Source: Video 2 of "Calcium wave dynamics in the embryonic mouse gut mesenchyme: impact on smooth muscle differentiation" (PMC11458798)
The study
The authors image calcium in the mesenchyme of guts dissected from mouse embryos, before and after smooth muscle forms, and test with drugs how calcium activity relates to smooth muscle differentiation.

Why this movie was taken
It is part of the basic description of calcium activity across developmental stages, here in the colon; a companion movie covers the midgut. The samples are colons at embryonic day 12.5 (E12.5), E14.5, and E14.5 guts cultured for 2 more days (E14.5+2). The calcium sensor GCaMP6f is expressed in the mesenchyme (Ht-PA::Cre crossed with floxed GCaMP6f; embryos with mesenchymal signal were selected). Greyscale shows GCaMP6f fluorescence, brighter when calcium rises. Guts were held in agarose at about 36.5 °C and filmed by confocal microscopy, typically at 2 Hz. A title card opens the file. All stages are described as having the same scale and frame rate. A clock in seconds is printed; whether it restarts for each stage is unsure. Scale bar 50 µm.

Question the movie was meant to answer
What calcium activity, if any, is seen in the colon mesenchyme at each stage, and how does it compare between stages?

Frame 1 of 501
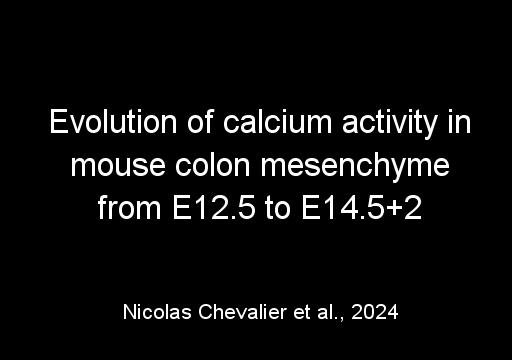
The embryonic mouse colon is a tube of endodermal epithelium wrapped in mesenchyme, and part of that mesenchyme will become the circular and later the longitudinal smooth muscle. Enteric neural crest cells also colonise this wall over the same period, broadly from the midgut end toward the anus. In mature gut muscle, calcium enters through voltage-gated L-type channels or is released from internal stores, then binds calmodulin and activates myosin light-chain kinase to drive contraction; gap junctions let the signal pass between cells as a wave. Undifferentiated mesenchyme could also signal with calcium, before it has much contractile machinery, and that activity might influence differentiation.

The experiment compares E12.5, E14.5 and E14.5 plus two days in culture, probably spanning the change from undifferentiated mesenchyme to young circular muscle, which generally forms later in the colon than in the midgut. GCaMP6f reports cytosolic calcium in the mesenchymal cells, so isolated flashes would suggest cells acting alone, and a travelling front would suggest coupling. Because the Cre driver can also label neural crest, cell shape and position will matter when assigning signals.

The tissue's present state is unknown: this frame is only the title card, so it gives no baseline for calcium activity.

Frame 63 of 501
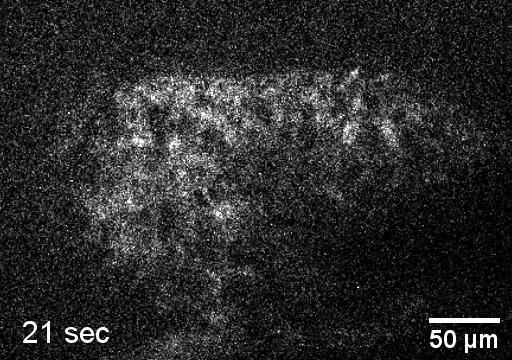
At E12.5 the colon mesenchyme appears as a loose population of cells with uneven GCaMP6f signal, and no organised wavefront crosses it at this instant. A weak, patchy glow fills the wall up to a fairly sharp outer margin. Within it, a few scattered spots about 10–15 µm across, some elongated, stand out as probably single cells or small clusters.

These brighter cells could be in the middle of a calcium transient, each releasing calcium from stores or letting it in independently of its neighbours. They could equally just carry more sensor, since Cre recombination is often mosaic, or lie better in focus. Some may be neural crest cells rather than muscle precursors; shape alone does not settle this here.

This is the first view of tissue, and the clock was already running during the stage card, so 21 s does not mean 21 s of observed activity. Only spots that rise and fall in later frames will count as calcium events.

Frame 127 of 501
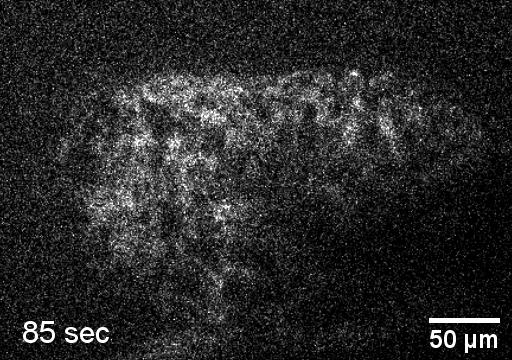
The E12.5 colon mesenchyme stays near a steady calcium level over these 64 s, with no sign of a coordinated wave or a rise shared between neighbouring cells. The brighter cells seen at 21 s, including the elongated pair near the outer margin and the isolated spot deeper in the wall, are still in place and about as bright at 85 s. That persistence weakens the idea that they were caught mid-transient. They more likely carry more sensor, lie better in focus or hold a higher resting calcium.

No single cell flashes convincingly at any second of this interval. The signal is noisy enough that one cell merely doubling its brightness for a few seconds would often be missed, so small local transients cannot be excluded. A band of cells rising together would be far easier to see, even a few percent above rest, and none appears.

The wall keeps its outline and does not contract; its texture moves by less than 0.3 µm. This would fit mesenchyme that has not yet formed working, electrically coupled muscle, though the movie does not show differentiation state directly.

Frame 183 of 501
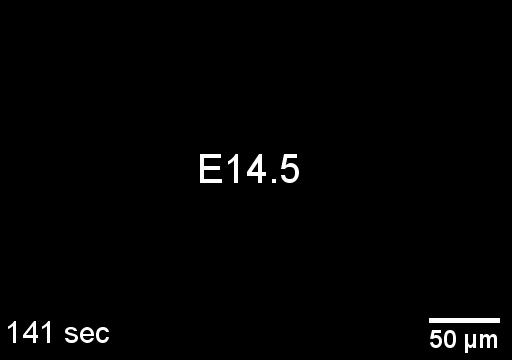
The E12.5 colon mesenchyme stays quiet to the end of its recording: from 85 to 139 s, the wall shows no travelling front and no shared rise in GCaMP6f signal. The same bright cells, including the elongated pair and the isolated spot deeper in the wall, persist with only noise-level flicker, which strengthens the view that they differ in sensor level, focus or resting calcium. One small profile just beyond the tip of an elongated cell brightens at 121–124 s and fades. It could be a single-cell transient, but it is the only candidate and stands just above the noise.

Across the roughly 120 s at this stage, the colon therefore shows no coordinated activity and no contraction. A wave raising calcium by only a few percent across the wall should have been visible, so the mesenchyme probably lacks the excitability or coupling needed for waves; weak flashes in single cells could still be lost in the dim signal.

The E14.5 card now appears with no tissue yet. The clock runs straight on to 141 s, so it is not time since that stage's recording began.

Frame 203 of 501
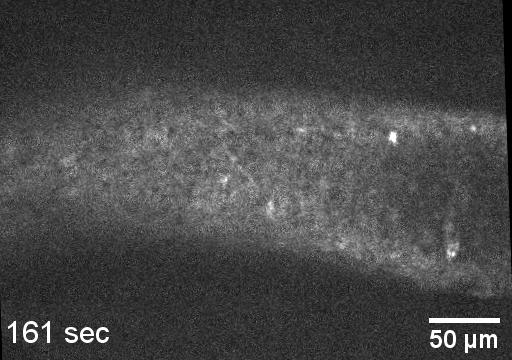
At E14.5 the colon mesenchyme shows a low, fairly even GCaMP6f signal along the tube, with no band or front of raised calcium at this first instant. Both margins of the wall are in view, roughly 110–130 µm apart. At one end a darker core lies between brighter margins, probably because the optical section there dips toward epithelium, which should not carry the sensor, while elsewhere it skims the mesenchyme.

A few small, bright spots stand out, including a very bright one near one margin and a thin, elongated profile near the other that runs across the gut's long axis. That orientation would suit a forming circular muscle cell, but a crest-derived cell or one simply rich in sensor would look similar.

One moment cannot separate a transient from steady brightness, and different sensor levels or imaging depth make brightness a poor comparison with E12.5. Whether E14.5 cells have become active depends on what changes next.

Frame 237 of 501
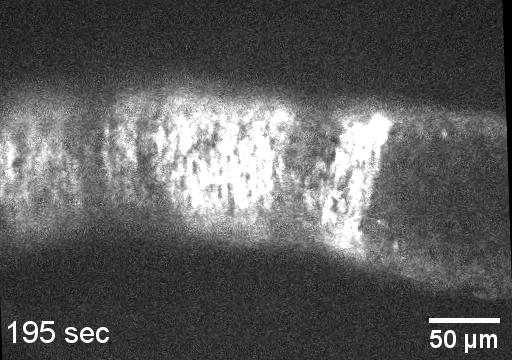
By E14.5 the colon mesenchyme has become excitable and coupled: it generates calcium waves that travel along the tube, which never appeared at E12.5. Some bright spots flash and fade within seconds, so they are probably single-cell transients. At about 170 s a patch at one margin ignites, and by 178 s it spans the visible wall as a ring segment. The ring then splits into two fronts moving in opposite directions at roughly 4–7 µm/s by the printed clock. Cells behind them return near baseline by 189 s, when a few light up close to the original site; by 195 s a second broad band fills that region.

Spread across the gut outpaces spread along it, and the active profiles lie circumferentially, suggesting aligned circular muscle precursors passing depolarization or calcium through gap junctions. Recovery behind each front probably reflects calcium removal and refractoriness, and the repeat suggests a local pacemaker site. Pacemaking may be intrinsic to the muscle: the first gut contractions in mouse, at E13.5, are reported to be myogenic (PMC11363105). The wall does respond weakly. After the ring passes, its two sides draw together by about 5 µm, roughly 8%, with the narrowest point several seconds after calcium peaks.

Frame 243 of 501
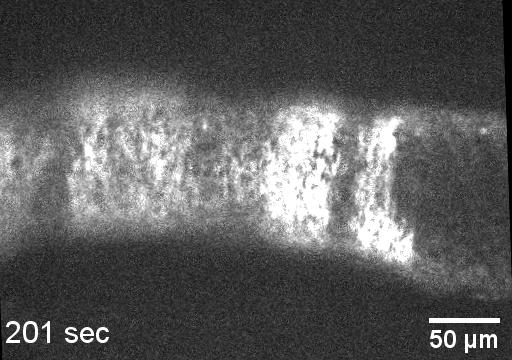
The E14.5 colon repeats its wave: the broad band of raised calcium clears at its centre within about 5 s and splits into two fronts moving apart at roughly 4–6 µm/s. The earliest-activated cells recover first, so a second cycle from nearly the same site supports a local pacemaker.

The new front follows the first wave's trailing edge across a dim gap of only 10–20 µm without merging, so cells there become excitable again within seconds of recovering. Those in the gap are probably still refractory, with channels or internal stores resetting.

The first wave's leading edge stalls near one margin but advances about 30 µm along the other, reversing its tilt. Conduction may differ around the circumference, or the optical section may leave the active layer there and dip toward unlabelled epithelium, hiding part of the wave. Dark specks within lit bands probably mark cells lacking sensor or not participating. The wall is still slightly drawn in where the second wave starts, by about 3 µm, so weak tension from one cycle probably runs into the next.

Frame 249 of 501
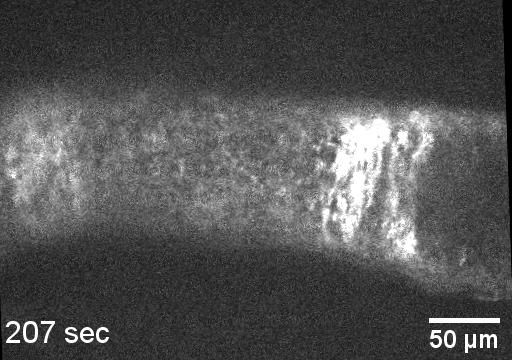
The E14.5 colon keeps its second wave going in both directions while the first wave's front dies in place. Away from the first wave's remnant, the other front advances at roughly 7 µm/s, and the cells between them return to low calcium without firing a third time.

The front following the first wave hesitates from about 203 to 205 s. Its rear cells keep recovering, so the band thins to a slanted strip before advancing and widening again by 207 s. That is what a wave meeting refractory cells should do: it waits until channels or calcium stores ahead reset. It resumes first along one margin, suggesting that recovery or coupling varies around the circumference.

The first wave's remnant fades to circumferential streaks and a patch near the opposite margin. At 207 s a fresh cluster fires just beyond it, perhaps re-excited by the arriving second wave, though a local transient is possible. The thinning band exposes elongated, circumferential profiles, supporting circular muscle precursors. Between the departing fronts, the quiet wall widens back by about 2 µm, as expected if the slight narrowing behind each wave was weak contraction that relaxes once calcium falls.

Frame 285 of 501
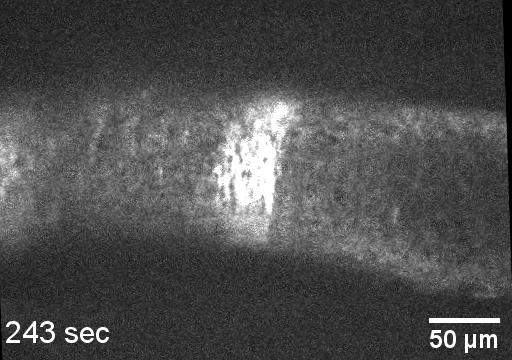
The E14.5 colon keeps generating waves, and the starting site shifts. By about 213 s the second wave reaches the region where the section dips toward the epithelium, and it continues as two arms along the margins. This fits an excitable mesenchymal sleeve around an unlabelled core, so the first front may partly have left the optical section rather than died. One arm finishes several seconds after the other.

Meanwhile elongated, circumferential cells fire at about 212 s, some 70 µm from the earlier origin and behind the other departing front, and by 219 s a broad third ring fills that area. It splits by 225 s. The branch moving into quiet tissue nearly fails at 231 s, shrinking to a thin streak, then strengthens and advances at roughly 4–6 µm/s. Perhaps few cells kept it alive until neighbours reached threshold; isolated cells flash ahead of it. A weaker activation starts near the third site at 229 s and travels only away from the third wave's departing branch, probably because the cells behind that branch are still refractory.

The change of site suggests several competing pacemakers. Behind the third ring the wall draws in by about 3 µm, while the quiet wall ahead widens by a few micrometres, as if weak contraction displaced luminal contents or tissue.

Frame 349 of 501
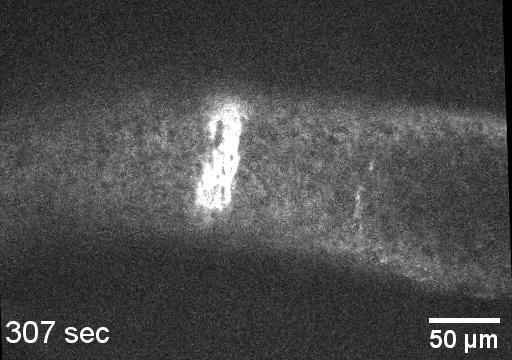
The E14.5 colon loses one wave, rests, then fires a fresh ring, so its rhythm is irregular. The third wave's remaining front slows to roughly 4 µm/s and by about 256 s has frayed into separate circumferential cells near the region where the section dips toward epithelium. It is gone by 262 s, with no arms along the margins this time. One elongated cell just beyond it fires at 252–256 s without carrying the wave on. Probably too few cells fired to bring their neighbours to threshold, though conduction outside the section is possible.

The wall then stays quiet apart from small spots until a patch at one margin brightens at about 271 s. It takes some 10 s to reach the opposite margin, a slow recruitment around the gut. By 286 s two bands flank the site, as expected from a ring that has split. One leaves the field; the other is still moving toward the quiet region at 307 s, at about 3–4 µm/s. About 42 s separates this start from the last weak one, roughly twice the earlier spacing. Perhaps a pacemaker slowed or skipped a cycle.

Thin circumferential profiles light up about 80 µm ahead of the front, suggesting cells that fire independently without recruiting a ring. Behind both waves the wall draws in by several micrometres, about 6–9%, then widens again, consistent with weak contraction.

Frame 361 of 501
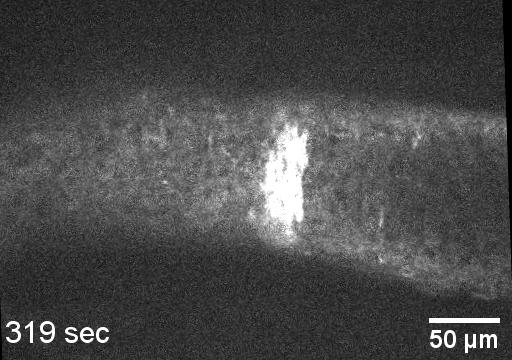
The E14.5 colon carries its ring onward as a continuous front, which evens out as it goes. Cells along one margin fire first, so the ring advances there at roughly 6–9 µm/s until about 312 s. That arm then nearly stalls while the centre and the opposite side catch up, leaving an almost upright ring moving at 3–4 µm/s by 319 s. Strong coupling between circumferentially aligned cells could straighten it by letting lagging cells be recruited sideways.

The active band widens to 40 µm or more, then narrows as the front slows and rear cells recover. Each cell therefore probably stays active for roughly 6–9 s.

Ahead of it, several small, compact cells and one elongated cell are bright together around 311 s and mostly fade by 317 s. They span distances the wave has not crossed, so it did not directly recruit them. They could be neural crest-derived cells in a separate network, or coincidental local transients. Just behind the ring, the two sides of the wall come together by about 4 µm, roughly 6%, once calcium there is falling, so these precursors already pull weakly on the tube.

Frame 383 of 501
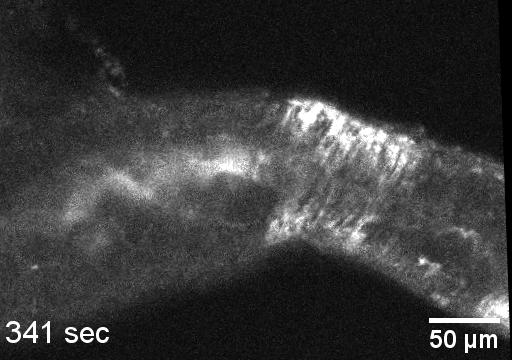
After two more days in culture, the colon wall appears to contain a more obviously muscular layer. A segment about 100 µm long has high GCaMP6f signal along both margins, and it resolves into thin, parallel profiles running around the gut, as expected of aligned circular muscle cells. This strengthens the earlier reading of circumferential cells as muscle precursors. The lit segment is longer than the 30-40 µm rings at E14.5, so a wave here may travel faster or keep cells active longer, or several cells may fire nearly together. A single moment cannot show its direction, or exclude steady brightness.

The tube bends here, with an indentation on its concave side, and is narrower than the neighbouring dim region. That could be contraction, but also its resting shape. The diffuse signal deeper in the wall may be inner mesenchyme or autofluorescence near the lumen, and the chain of spots outside could be mesenteric tissue. The E14.5 ring's end is not seen.

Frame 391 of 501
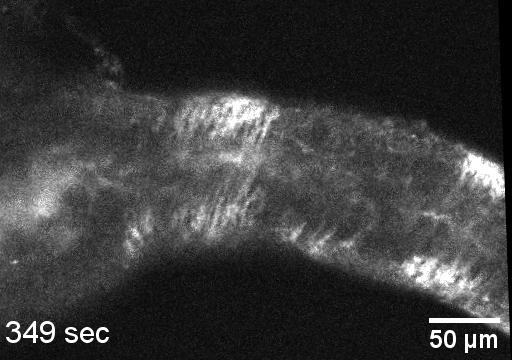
After two days in culture, the colon wall generates waves from more than one place and visibly contracts. The long lit segment was a moving wave: its rear cells recover within about 3 s while its front creeps toward the bulkier region. There, a new ring ignites at about 344 s, spreads both ways, and joins that front by 348 s. Such fronts should annihilate, because each meets refractory cells; whether this pair does is not yet shown. A third wave advances from the opposite end at roughly 4–8 µm/s, and small groups along the concave margin fire ahead of it about 5 s after the first wave cleared.

The wall pulls inward where the new ring fires, and the tube there narrows by roughly 15%, while the segment that the first wave has left widens again by about 10%. Landmarks shift with it. Calcium is therefore probably engaging myosin in circular muscle, more strongly than at E14.5, although pulling from outside the field could contribute. The bend changes shape too, so it was not simply a fixed resting feature.

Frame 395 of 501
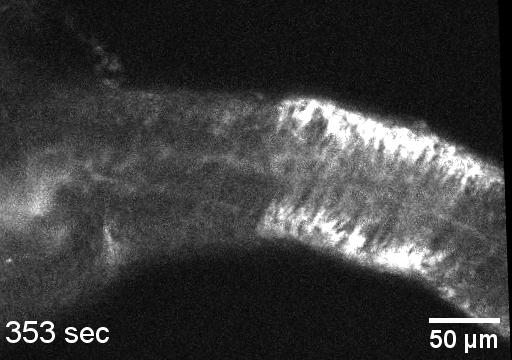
The cultured colon now fires a long segment almost at once, while the earlier pair of waves dies out. The first wave and the new ring dim after joining, leave one thin circumferential streak at 351–352 s and are gone by 353 s, with neither emerging on the far side. That is the annihilation expected when each front meets refractory cells. The ring's outer arm survives only as a small patch creeping into the bulkier wall.

The cells ahead of the third wave act as a second ignition site: they brighten along the concave margin from 349 s, join the wave by about 351 s, and the opposite margin lights over roughly 80 µm within one second. That is too fast for the earlier 4–7 µm/s, so probably the new site spread around the gut and met the wave, or many cells crossed threshold together. The active segment reaches about 150 µm, then borders recently fired, perhaps still refractory muscle. It has not clearly narrowed yet, though contraction could lag calcium.

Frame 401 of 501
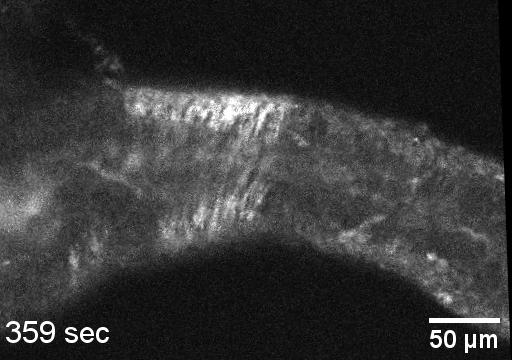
The cultured colon passes its calcium wave into wall that had just fired, and the front speeds up as that wall recovers. It creeps at roughly 5–8 µm/s at first. From about 356 s it quickens to 15–20 µm/s along the concave margin, while on the opposite side about 50 µm lights within one second near 358 s before the front slows beside the bulkier wall. Cells nearest the wave were among the last to recover from the earlier firing, so conduction probably quickens as it reaches muscle with more rested channels or stores.

Behind it, the roughly 100 µm that fired almost together also recovers together by about 358 s, suggesting transients of about 5–6 s. That segment now contracts: the tube narrows by roughly 7–12% by 357 s, 5–6 s after its muscle lit and as calcium is falling, so force lags calcium. The bend sharpens at 355–358 s and rounds again by 359 s, while the wall ahead of the front widens briefly. As muscle dims, a thin oblique process remains near the concave margin, perhaps a crest-derived or interstitial cell.

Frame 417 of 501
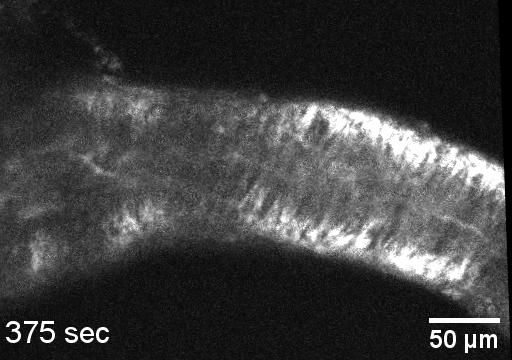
The cultured colon rests briefly, then re-excites its wall from several places and links them into one long active segment. The previous wave dies in the bulkier wall, leaving only small patches on the concave margin by 367 s, but another front has already entered from the opposite end, creeping along that margin at about 7 µm/s. A new ring ignites between them at about 369 s, first on the convex margin, and spreads both ways at roughly 8–15 µm/s.

At 372 s separate muscle groups on both margins fire in the gap, and by 375 s they have fused into at least 150 µm of active wall. Rested muscle there was probably close to threshold, so multiple starts outpaced the fronts, although links outside the section are possible. The ring's centre and the first cells at the far end have already recovered.

The wall moves a few seconds behind its calcium. The part crossed by the previous wave narrows by about 10% by 363–365 s, relaxes by 369–371 s, and narrows again by 375 s where the new ring began; the still-resting segment widens until it fires. A thin curved process stays steady as muscle flashes around it, supporting a non-muscle identity.

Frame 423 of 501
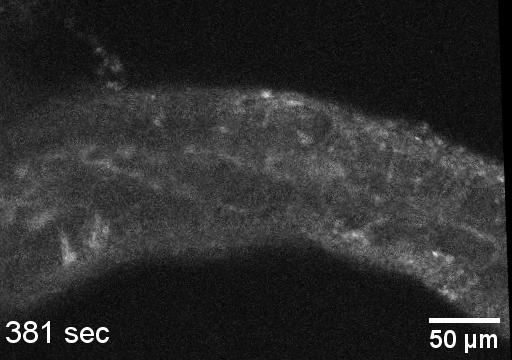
The cultured colon now resets its long active segment: calcium starts falling at the flanks by about 377 s and is near baseline along both margins by 380 s. Recovery sweeps in at roughly 10 µm/s from the side where the ring began, then the remaining muscle dims within about 3 s, as expected if it fired nearly together.

The ring's outer front fails on the convex margin by about 378 s. On the concave margin it creeps on into the bulkier wall at about 6 µm/s, shrinking to two circumferential profiles, probably too few cells to recruit a full ring.

As calcium falls, the concave wall kinks inward near the receding edge and the long segment narrows by about 10% by 379–381 s, while the wall where the ring began, quiet for several seconds, widens by 5–10 µm. Myosin force therefore lags calcium by seconds, and the earlier muscle is relaxing, perhaps also stretched by displaced contents, as the later muscle contracts. Thin oblique processes persist through the recovery, further supporting a non-muscle identity.

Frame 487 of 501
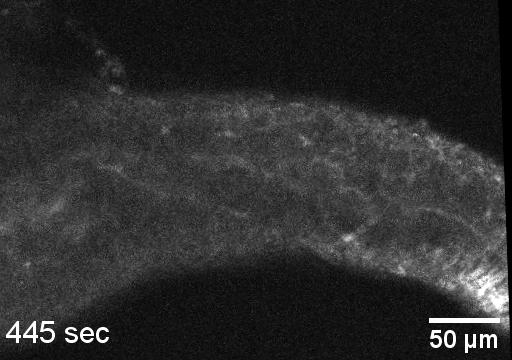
After two days in culture, the colon fires two similar rings, starting at about 390 and 420 s. Each begins on the convex margin near the bend, reaches the concave margin within 1–2 s and splits. The main branch runs toward the end from which earlier waves entered, at roughly 8–16 µm/s, and leaves the field along the concave margin; the second pauses for several seconds on the convex margin around 421–427 s before resuming. The other branch enters the bulkier wall both times, as a few cells creeping along the concave margin until about 410 s and again until about 433 s, so conduction there stays marginal.

One pacemaker near the bend has probably become dominant, so direction depends on which site fires first. Small cells on the convex margin brighten from about 378 s and stay bright until the 390 s ring starts beside them; whether they trigger it is unknown.

Narrowing of about 8–10% follows each wave along the tube, deepest 5–7 s after the muscle lights and as its calcium recovers, then relaxes. This repeat supports calcium-driven contraction. A thin oblique process behind the second wave flashes at 434–439 s while nearby muscle is quiet, so some non-muscle-like cells have transients of their own.

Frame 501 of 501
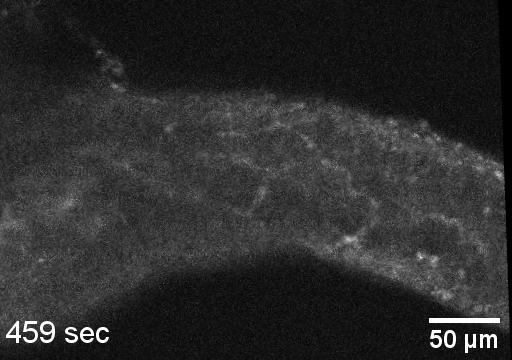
The cultured colon ends the movie at rest: the last active circular muscle on the concave margin dims between 447 and 450 s, as the wave finishes or leaves the field, the narrowing behind it relaxes, and no new wave starts by 459 s. The last two rings began about 30 s apart, yet nearly 40 s have now passed without another, so the pacemaker is probably variable.

With the muscle quiet, a thin branching network stands out, and compact cells near the concave margin are again visible, as in earlier quiet periods. A short oblique process brightens at 456–459 s. It is the one that flashed at 434–439 s and was dim between, so it is probably having repeated calcium transients rather than just entering the section. These are probably crest-derived or interstitial cells.

Across stages, the colon goes from no detected waves or wall movement at E12.5 to slow rings with weak narrowing at E14.5, then often faster waves, longer active segments and somewhat stronger, quicker narrowing after culture. That fits maturing muscle excitability, coupling and contractility, but does not show that calcium drives differentiation.

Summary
The colon mesenchyme behaves as an excitable tissue that matures across the three stages. At E12.5 (20–139 s), scattered cells hold steady GCaMP6f signal, no wave is detected and the wall does not move. At E14.5 (160–319 s), circumferentially oriented cells, probably circular muscle precursors, fire as rings. Most rings split into two fronts moving at 3–9 µm/s, with starts near 170, 189, 212, 229 (weak, one-way) and 271 s. Cells stay active for about 6–9 s, and the wall behind each ring narrows weakly, by roughly 5–8%, some 8 s or more after calcium peaks. Local pacemaker sites and gap-junction coupling are likely but untested in this movie.

After two days in culture (340–459 s), aligned muscle-like profiles fire from several sites, with transients of about 5 s. Fronts move at about 5–20 µm/s, and segments of 100–150 µm sometimes light almost together. Two waves meet and vanish by 353 s. Narrowing of about 7–15% follows each wave within seconds, then relaxes; the wall is quiet by 450–459 s.

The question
The movie answers this partly: it shows clear differences between the samples, but not how general they are. E12.5 shows no coordinated calcium activity; a band even a few percent above rest would have been visible, but weak single-cell flashes could be missed, and one faint candidate occurs at 121–124 s. E14.5 shows repeated, irregular travelling rings plus isolated cell transients. E14.5+2 shows multisite, often faster and longer activations with clearer wall movement, including rings from 390 and 420 s. One recording per stage cannot give reliable frequencies, brightness cannot be compared safely, and speeds assume the printed clock is true tissue time. Nothing here tests whether calcium drives differentiation.

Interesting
1. Contraction already accompanies calcium waves at E14.5, contrary to first appearance. The wall sides draw together by 4–6 µm behind rings, and wall ahead often widens beforehand; after culture, narrowing is somewhat stronger and peaks sooner, about 4 s after calcium. This agrees with reported myogenic contractions from E13.5 in mouse gut (PMC11363105). Fairly sure of the movement, less of the stage difference, since one sample per stage was seen. Test by tracking diameter with calcium, blocking myosin, and staining for smooth muscle actin and phosphorylated myosin light chain.

2. Recovery state may set conduction: a front hesitates behind an earlier wave (203–205 s), a weak wave travels only one way (229 s), colliding waves disappear (348–353 s), and another quickens away from recently fired wall (353–359 s). This fits refractoriness; fairly sure of the behaviour, less of the mechanism, as optical sectioning could mimic failure. In the companion E12.5 midgut movies, coordinated activity dwindles within minutes of nifedipine, and after a burst with the gap-junction blocker enoxolone. Test in colon with paired stimuli at varied intervals, with and without these blockers or store-release blockers.

3. Thin oblique processes and a branching network persist while muscle flashes, and one process fires by itself at 434–439 and 456–459 s. They may be neural crest-derived or interstitial cells; in the companion crest-only E12.5 midgut movie, single cells within a network light up without forming rings. Low confidence in identity. Test by staining the same tissue for Sox10, Tuj1 and Kit, with three-dimensional imaging.

